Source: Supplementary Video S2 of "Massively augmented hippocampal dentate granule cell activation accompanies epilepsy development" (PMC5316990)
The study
The authors use calcium imaging and patch recordings in mouse brain slices to examine how hippocampal dentate granule cells respond to input during and after epilepsy development. Epilepsy is induced with pilocarpine, which triggers status epilepticus (SE), stopped with diazepam after 40 min.

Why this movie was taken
It is one of five matching videos, from control mice and from mice at four times after SE. This one is from a C57BL/6 mouse 3-7 days post-SE. A 350 µm horizontal hippocampal-entorhinal slice was bulk-loaded with Oregon Green BAPTA-1 AM, a dye that brightens when calcium rises; in these cells a somatic rise reports action potential firing. The perforant path, the input to the granule cells, is stimulated at 400 µA (1 Hz, 10 pulses). A white circle at bottom right marks each pulse. Single greyscale panel, swept-field confocal, 40x lens, 256 x 256 pixels. Playback is stated to be real time; the Methods give 55 frames/s. No clock or scale bar is visible in the frames checked.

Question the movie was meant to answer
Which granule cells, and how many, show calcium changes when their input is stimulated at this time after SE?

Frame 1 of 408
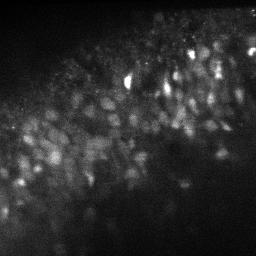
The dentate granule cells lie here as a packed oblique band of rounded somata, most of them loaded with the calcium dye. The scattered somata on the band's lower side probably lie in the hilus, which would put the dim, speckled neuropil on the other side in the molecular layer, where perforant path axons from entorhinal cortex contact granule cell dendrites.

In healthy tissue, granule cells rest at very negative potentials and are restrained by feedforward and feedback GABAergic inhibition, so few fire to a cortical volley; this sparse firing is the "dentate gate" protecting CA3. In other studies, SE kills hilar interneurons and mossy cells and alters inhibition within days. The ten pulses will test how many cells are driven past threshold 3-7 days after SE: spikes open voltage-gated calcium channels, and somatic calcium should jump quickly, then decay more slowly as it is buffered and pumped out.

For now the circuit appears to be at baseline, with no pulse marker showing. The cells differ in brightness, but one frame cannot show firing: the dye fluoresces at resting calcium, and loading and depth vary. The few very bright, compact somata may be heavily loaded, calcium-overloaded after slicing, or glial. Only a rise over each cell's own baseline, timed to a pulse, will identify responders.

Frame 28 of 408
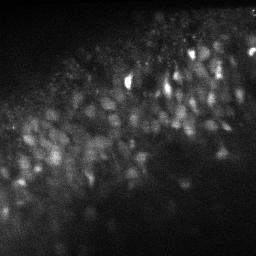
The granule cells stay quiet through this stretch, which is still baseline: no pulse marker appears, and no soma brightens beyond the flicker between neighbouring frames. The packed cells and the scattered cells on the presumed hilar side share only a gentle dimming, probably dye bleaching, since it is common to cells throughout the layer. In roughly a second of recording, none of the loaded cells fired a spontaneous burst large enough to see, and no synchronous, seizure-like discharge swept the layer. That fits granule cells resting well below threshold without entorhinal drive, although so short a window cannot rule out rare spontaneous firing, and a single spike's small calcium rise could be lost in the noise.

The very bright, compact somata are also steady, so their brightness is not a passing response. It probably reflects heavy loading or chronically high calcium. If the dye in them is near saturation, they could hide later spikes.

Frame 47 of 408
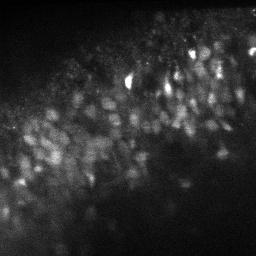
The first perforant path volley has arrived, and a large share of the granule cell layer has fired to it. Within two frames of the pulse marker (under a tenth of a second), about 50 cell-sized sites, out of some 120 sampled, jump by more than 5%, and the strongest by 20-35%. They lie along the whole band: the packed cluster at one end, a run of dim somata through its middle, and a column of cells at the far end. Entorhinal axons probably released glutamate onto granule cell dendrites, driving these cells past threshold so that spikes opened calcium channels at the soma. A rise this abrupt and locked to the pulse fits that better than drift or slow glial signalling. The haze around the cluster jumps too, probably from dendrites and out-of-focus responders.

Silent neighbours lie among the responders. The scattered presumed hilar cells and the very bright somata barely change, so this is not a field-wide brightening. Inhibition may be restraining the silent cells, though poor loading or severed inputs could also explain them. Whether this recruitment is abnormal needs the control video, and one pulse cannot show whether the same cells respond reliably.

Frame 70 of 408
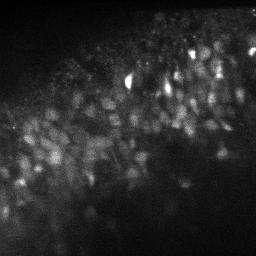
The granule cells that answered the first volley are now clearing their calcium, all along the layer. In the packed cluster, the middle of the band and the far end, responding somata fall together, as does the soft glow between them, which probably comes from dendrites, out-of-focus responders and neuropil. Averaged over the strongest responders, about half the rise has gone within half a second. Clearance is not complete, though: just before the next pulse is due, these cells still sit about 5% above their starting level once bleaching is allowed for, a quarter of the original rise.

The fast rise and slower fall support spike-driven entry through voltage-gated channels, followed by binding to buffers (including the dye) and removal by membrane pumps, exchangers and uptake into the ER. Cells that did not respond lose only a percent or two, which argues against bleaching or focus drift as the main cause of the fading.

No second wave of cells lights up, so the volley did not trigger visible reverberating or spreading discharge. Surviving inhibition may be ending the firing, but this dye cannot show it directly.

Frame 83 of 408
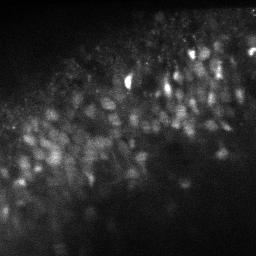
The second perforant path volley arrives just after this interval begins and fires the granule cell layer again as widely as the first. About 50 sites jump past 5% within two frames of the marker, mostly the same ones: the packed cluster, the run of dim somata through the middle of the band and the far-end column. By the end of the interval, less than half a second after the pulse, they have lost roughly a third to two-thirds of the rise, so calcium removal follows the same course as before.

The recruited set is not identical. A cell near the outer, molecular-layer edge that rose strongly to the first pulse now gives almost nothing, while another on the cluster's hilar side, nearly flat to the first pulse, rises about 11%. Cells near threshold probably fire or fail from pulse to pulse, depending on transmitter release and inhibition.

The strongest responders start this second rise from their residual calcium and peak slightly higher than before. The scattered presumed hilar cells hold steady, and no delayed or spreading activation follows the volley.

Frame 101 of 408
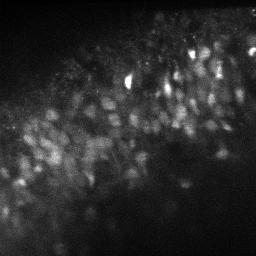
The third perforant path volley reaches the granule cells near the end of this interval and fires them again, after a stretch in which no loaded cell visibly fired on its own. Until the pulse, the responders sink toward the small residual level left by the earlier volleys. Then about 40 sites jump past 5%, in the packed cluster, the middle of the band and the far end. This is a little fewer than the 50 recruited by the first two pulses, and the strongest cells add about 11% instead of 17-19%.

Three pulses in, a core of cells has answered every time, probably because these cells receive stronger intact perforant path input, weaker inhibition, or both. The smaller third increment could reflect short-term depression of entorhinal release, lasting inhibition, or dye already partly bound by leftover calcium. The haze rises with the cells and could be dendritic calcium or out-of-focus responders.

The two clearest presumed hilar cells stay flat across the pulse, so this dye gives no sign that they were recruited.

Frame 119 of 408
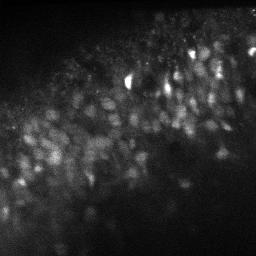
The granule cells are clearing the calcium left by the third volley, across the packed cluster, the middle of the band and the far end. Responders that stood about 20-30% above their starting level just after the pulse sink to about 2-12% above it, while the brightest cells and other non-responders hold their own slow trend. With no new pulse marker, this shared fall confirms that the third volley recruited the layer again, though overlapping glow makes it hard to give every site its own cell.

A dim, rounded cell deeper on the presumed hilar side behaves differently. It began to brighten toward the end of the previous interval and keeps rising gradually here, by several percent, with no step at any pulse, while the tissue around it stays flat. This slow course fits an astrocyte or other glial cell releasing calcium from its ER better than a spiking neuron, although no marker identifies it.

No delayed wave of firing follows, so neuronal activity again ends after one brief response instead of reverberating through the layer.

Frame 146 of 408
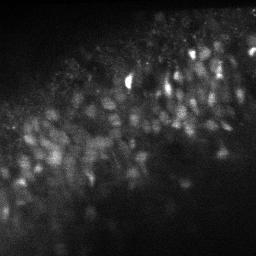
The fourth perforant path volley arrives early in this interval and again fires granule cells along the whole band. About 39 sites jump past 5% and then decay over the rest of the interval, ending close to where they began. The strongest somata in the packed cluster and at the far end each add roughly 15-20%, so transmission at 1 Hz has settled into a reliable pattern after the drop at the third pulse. Before each volley these cells carry a similar small residue of calcium, about 5-6% above rest, so entry and clearance appear to have reached a balance.

Silent cells remain scattered among the responders, and inhibition or intrinsic excitability could be holding them below threshold. The two clearest presumed hilar cells give no pulse-locked rise.

The dim, rounded cell deeper on the hilar side continues its gradual rise to about 10% above its starting level and then levels off. It ignores the pulse itself, so if the train is driving it, the link must be slow, as in glial store release.

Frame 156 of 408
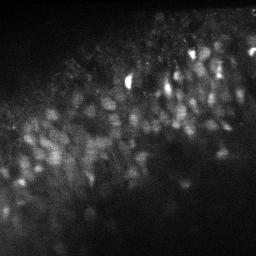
The fifth perforant path volley reaches the dentate late in this interval, and the granule cells fire to it once more. About 37 sites rise past 5% within two frames of the marker, in the packed cluster, the middle of the band and the far end. The strongest stand about 15-30% above their starting level when the interval closes. Only a few frames follow the pulse, so the decay is barely under way, but the speed of the jump already marks it as spike-driven. The very bright cells hold their level, and at least one of them is bright enough to be clipped in the recording, which could hide a rise.

The two clearest cells on the presumed hilar side also stay flat across the pulse. The nearer one is roughly triangular, with its tip toward the granule cell layer, a shape that would suit a basket cell, though no marker identifies it. Its steadiness does not show that inhibition was silent: in other studies, fast-spiking interneurons buffer calcium strongly, so a few spikes could leave little somatic signal. A feedforward inhibitory cell could therefore be firing unseen while helping hold the silent granule cells below threshold.

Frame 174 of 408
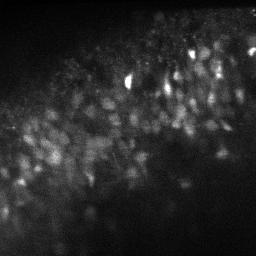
The granule cells clear the calcium left by the fifth perforant path volley, with no delayed firing visible over the next two-thirds of a second or so. Responders in the packed cluster, the middle of the band and the far end fall together, from roughly 14-28% above their starting level to about 12% or less. Non-responders lose only the small amount expected from bleaching, so this is a matching fall after a real, distributed response.

The strongest cells do not quite reach rest before the next input. They carry about the same small residue, 5-6%, as before the third, fourth and fifth volleys, so calcium has stopped building although it is never fully cleared. Pumping and buffering seem able to keep pace with brief firing at 1 Hz.

The very bright cells and the two clearest presumed hilar cells show no pulse-related change. The dim, slow cell deeper on the hilar side stays at its raised level while the granule cells rise and fall, which again separates its behaviour from spiking.

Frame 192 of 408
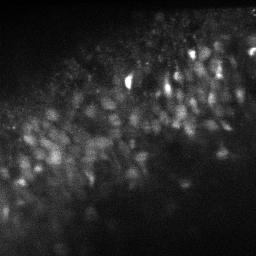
The sixth perforant path volley arrives about a third of the way through this interval and fires granule cells along the band again. About 42 sites jump past 5%, then decay over the remaining frames. The core responders repeat, while others change: a cell near the outer edge of the layer, silent to the previous pulse, now rises about 14%; one on the outer side that had answered all five earlier pulses gives nothing; and a far-end cell that also answered all five barely moves. Firing in these cells is probably probabilistic, as expected near threshold.

A quiet soma need not mean an input that failed. Perforant path synapses sit on the outer dendrites, and granule cell dendrites strongly attenuate signals between distal dendrite and soma (PMC5896953, PMC8920506). Some silent cells may therefore be receiving subthreshold excitation that opens too few somatic calcium channels to show. The molecular layer's neuropil has risen by a few percent or less with the volleys, most clearly beside the packed cluster. That could be calcium in axons and dendrites, or light scattered from the bright somata.

Six pulses in, repetition has reshuffled some members without recruiting more cells.

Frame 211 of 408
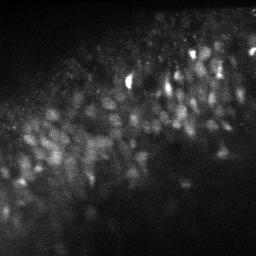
The granule cells meet the seventh perforant path volley near the end of this interval and fire promptly. Before the pulse they finish clearing the sixth response and show no activity of their own. Then about 40 sites jump past 5% within two frames. In the packed cluster one soma that gave only about 6% to the previous pulse now rises about 15%, and at the far end a cell that missed the last volley answers again. The very bright cells barely change, and the two clearest presumed hilar cells show no clear jump.

The last frame falls roughly a tenth of a second after the pulse, and that timing matters. Spikes open somatic calcium channels within milliseconds, and this high-affinity dye typically peaks within tens of milliseconds, then decays over hundreds. The responders are already past their peak and beginning to fall, as expected of brief firing, probably one or a few spikes, instead of a prolonged burst.

The cell-to-cell swings alongside a stable total suggest that each volley draws a largely fixed core plus a changing fringe of near-threshold cells.

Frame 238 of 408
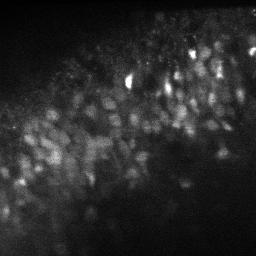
The granule cells complete one clear calcium cycle here and start another. After the seventh volley, responders along the whole band fall steadily until the eighth pulse arrives a few frames before the end, when about 41 sites jump past 5% again. Both ends of the interval lie at about the same phase after a pulse, and the core responders look alike at both and dim between, which is what repeated, reliable recruitment should give.

The fringe has changed once more. An elongated cell on the hilar side of mid-layer, silent or weak to the first seven pulses, now rises about 13%. It may have been close to threshold all along, or the balance of excitation and inhibition on it may have shifted.

Nothing spreads between volleys, and the residue of calcium before the pulse is no larger than it was several pulses ago. The dim, rounded cell deeper on the presumed hilar side has meanwhile lost most of its slow rise, so its event lasted several seconds, much longer than any granule cell response.

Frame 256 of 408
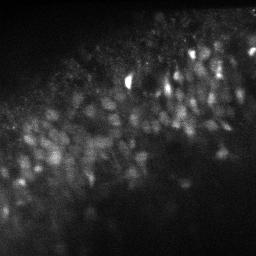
The granule cells are clearing the calcium load left by the eighth volley, which arrived just before this interval. Responders in the packed cluster, through the middle of the band and at the far end sink together over about two-thirds of a second, from as much as 25% above their starting level to about 10% or less. The elongated hilar-side cell that had just joined falls with them. The very bright cells and other non-responders keep only their slow bleaching trend, so a general loss of signal does not explain this.

Mature granule cells normally contain much calbindin, which supplies about half of their calcium buffering (PMC8333054). Together with the dye itself, this buffer would blunt the peak from one or two spikes and slow its decay. The rises seen here could therefore reflect few spikes per cell, but without a calibration the number cannot be read from the movie.

No loaded cell shows a delayed rise of its own, so the volley still does not set off visible lasting activity.

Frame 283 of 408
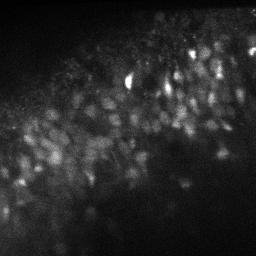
The ninth perforant path volley reaches the granule cells about a third of the way through this interval and again fires them along the whole band. About 39 sites jump past 5% within two frames, then decay with the usual half-second course. The elongated hilar-side cell that joined at the eighth pulse repeats its rise of about 13%, and a mid-layer cell that had been weak for several pulses now gives about 15%, while some earlier participants stay quiet. The core in the packed cluster and at the far end repeats with little change in size. The very bright cells and the two clearest presumed hilar cells show no strong pulse-locked response.

Nine volleys have produced no visible wind-up: the number of responders and their peak level are steady, and the residue before each pulse has not grown since the first few. In other work, sustained dentate discharge usually needs faster trains, which let extracellular potassium accumulate and inhibition weaken. At 1 Hz, uptake probably clears potassium between pulses, though these frames cannot show it.

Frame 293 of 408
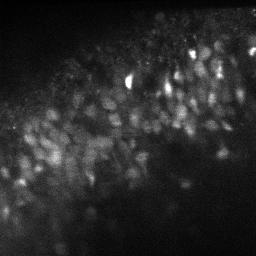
The granule cells receive the tenth perforant path volley shortly before this interval ends, and they fire to it as they did to the earlier ones. About 41 sites jump past 5% within two frames, spread through the packed cluster, the middle of the band and the far end. The strongest somata add 15-20%, and only about a tenth of a second has passed, so most of that rise is still present in the last frame. The very bright cells stay nearly level. The two clearest presumed hilar cells add at most a percent or two, close to their noise.

The response is about as large as it has been since the third pulse. The core cells have answered ten times out of ten, while a fringe has come and gone, so recruitment is reliable without growing. The silent cells between them are probably held back by their negative resting potential and remaining inhibition, or lack intact input or suitable dye loading. The stretch that follows should show whether any firing outlasts the input.

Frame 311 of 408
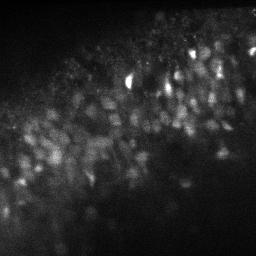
The granule cells stop firing after this last response and clear its calcium, with no afterdischarge visible over roughly the next two-thirds of a second. In the packed cluster, an elongated soma beside the brightest one and a rounder soma nearer the molecular layer fall from more than 20% above their starting level to about 5%, and responders in the middle and far end of the band fall with them. By the end of the interval, the strongest cells still hold about 7% above rest once bleaching is allowed for, similar to what they carried between pulses.

No new cells join in, so recurrent excitation does not visibly sustain firing here. Mossy fibre sprouting, which lets granule cells excite one another, would probably be immature at 3-7 days: early staining has been reported at day 7 in rats (PMC6974466), and axons of newborn cells reach the inner molecular layer over two to four weeks (PMC5943493). This movie does not test that.

The triangular presumed hilar cell is several percent brighter than a second or two earlier, without a step at the pulse. It may be a slow calcium rise, but a slight focus change could produce it.

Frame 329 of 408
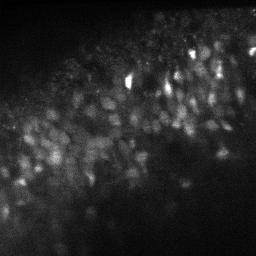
The granule cells finish clearing the last volley's calcium over this further two-thirds of a second, and none shows a new rise. The strongest responders sink from about 7% above rest to about 3%, below the level they held before any volley after the first. With no pulse to interrupt the fall, the slow tail of clearance now shows itself. It suggests that the residue carried between pulses was calcium still waiting to be removed, probably held on buffers and released as pumps and ER uptake drew free calcium down.

No pulse marker appears, even though an eleventh volley at the earlier spacing would fall about a third of the way through. This confirms that the train was ten pulses long.

The very bright somata keep their levels, and the triangular presumed hilar cell stays slightly raised without any abrupt change. With entorhinal drive gone, the loaded cells show no delayed or rebound firing large enough for the dye to resolve. Isolated spikes could still be missed.

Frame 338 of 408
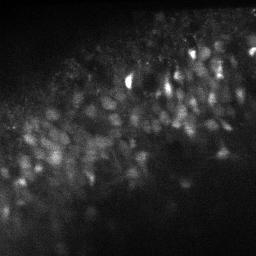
The granule cells settle almost to rest over this further third of a second, about two seconds after the last volley. No pulse marker appears, and no soma in the packed cluster, at the far end of the band or on the presumed hilar side makes a sudden rise. The strongest responders are still about 2% above rest and falling slightly, so removal is only just outpacing entry, with no late discharge that the dye can resolve.

This also bears on the very bright, compact somata. They kept much the same level before, during and after the train, so they are poor candidates for responders. However, some are clipped in the recording and so could hide a rise. Chronic calcium load, heavy dye uptake or a non-neuronal identity remain possible.

The dark gaps among the loaded somata, such as the one between two of the very bright cells, may hold unloaded cells or a capillary. Any granule cells there could have fired unseen, so the movie samples recruitment only among cells that took up dye.

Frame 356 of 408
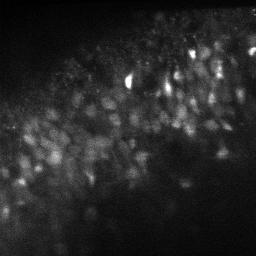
The granule cells complete their return to rest over this further two-thirds of a second, which ends roughly two and a half seconds after the last volley. The strongest responders end about 1% above their starting level once bleaching is allowed for. No pulse marker appears, and no soma rises abruptly.

The longer wait also helps with glia. In other studies, AM dyes load glia readily, and astrocytes give slow calcium waves that come largely from internal stores (PMC11727817). One cell fits that timing: the dim, rounded cell deeper on the presumed hilar side, which brightened gradually from about the third volley, stayed raised for some seconds and faded before the train ended. The triangular presumed hilar cell drifted up later and is now easing down. Neither rise spread to neighbours, no wave followed the train, and focus changes or slow neuronal calcium remain possible. The train therefore engaged few loaded glia visibly, if any.

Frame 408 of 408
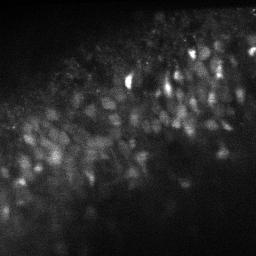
The granule cells end the recording at rest. Across this last stretch of nearly two seconds, finishing more than four seconds after the final volley, no loaded soma in the packed cluster, along the rest of the band or on the presumed hilar side rises abruptly, and no pulse marker appears. The former responders come within about 1% of their starting level once bleaching is allowed for, so the calcium from ten volleys has been cleared. The triangular presumed hilar cell completes its slow decline.

Taken together, entorhinal input recruited granule cells along the whole band at every one of the ten volleys, with about 50 responding sites at first and about 40 later. A core fired each time, and a fringe came and went. The gate looks leaky for each single volley, because so many cells pass one input on, yet it still contains the activity: no spread, build-up or afterdischarge followed. The matching control slice, measured the same way, shows only about four to seven responding sites per pulse, so recruitment here is clearly larger. One slice of each cannot show how consistent that is, or which mechanism causes it.

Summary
Dentate granule cells receive entorhinal input through the perforant path, and strong resting potentials and GABAergic inhibition normally let few fire. Somatic calcium rises when spikes open voltage-gated channels, then falls as it is buffered and pumped out. Ten volleys arrive about 27 frames apart, from about 1.6 to 10.6 s of a 15 s recording.

The loaded cells were quiet beforehand. Every volley then fired granule cells along the whole band: about 50 sites at the first two pulses and about 40 at each later one. Calcium peaked within two frames and was about halfway back after half a second. The strongest cells kept 5-6% of residual calcium between pulses, a plateau reached within the first few volleys, and cleared it over two to three seconds afterward. No wind-up, spread or afterdischarge appeared.

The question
Perforant path stimulation raises calcium in roughly a third or more of the sampled cell-like sites. Of 124, 45 responded to at least half the pulses, 14 to one to four, and 65 to none. They lie in the packed cluster, the middle of the band and the far end, intermixed with silent cells. Frames 44-47 show the first response, and 71-73 and 290-293 show repeats. Measured the same way, per-pulse responders were 4-7 of 140 in the control movie, 2-11 of 165 at 14 days, 45-55 of 91 at 2-3 months and 36-44 of 169 at 6 months. Recruitment at 3-7 days is therefore far above the control. Limits are one slice per time point, overlapping glow, sites that may not be granule cells, and unloaded or clipped cells. The cause is not visible: in another epilepsy model, excess recruitment at 400 µA was linked to stronger perforant path excitation (PMC8920506), while after SE weaker inhibition is also plausible.

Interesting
First, a core answers all ten pulses while a fringe changes: one outer cell fires only at the first, another drops out after the fifth, and a hilar-side cell joins strongly at the eighth and ninth. I am confident of the pattern, but not of its cause, which could be variable release, inhibition or excitability near threshold. Patch recordings from core, fringe and silent cells, with and without GABA-A block, would test it.

Second, residual calcium settles at a plateau instead of accumulating. This is well supported, but dye buffering probably lengthens the tail. Repeating the train with a lower-affinity dye at several rates would show how much is the cell's own clearance.

Third, a dim cell on the presumed hilar side brightened slowly from about the third volley and stayed raised for several seconds, ignoring individual pulses; the triangular cell drifted up later. Glial calcium is possible, but identity and cause are uncertain, and focus could contribute. Repeated trials with an astrocyte marker, with and without stimulation, would test whether the train drives it.

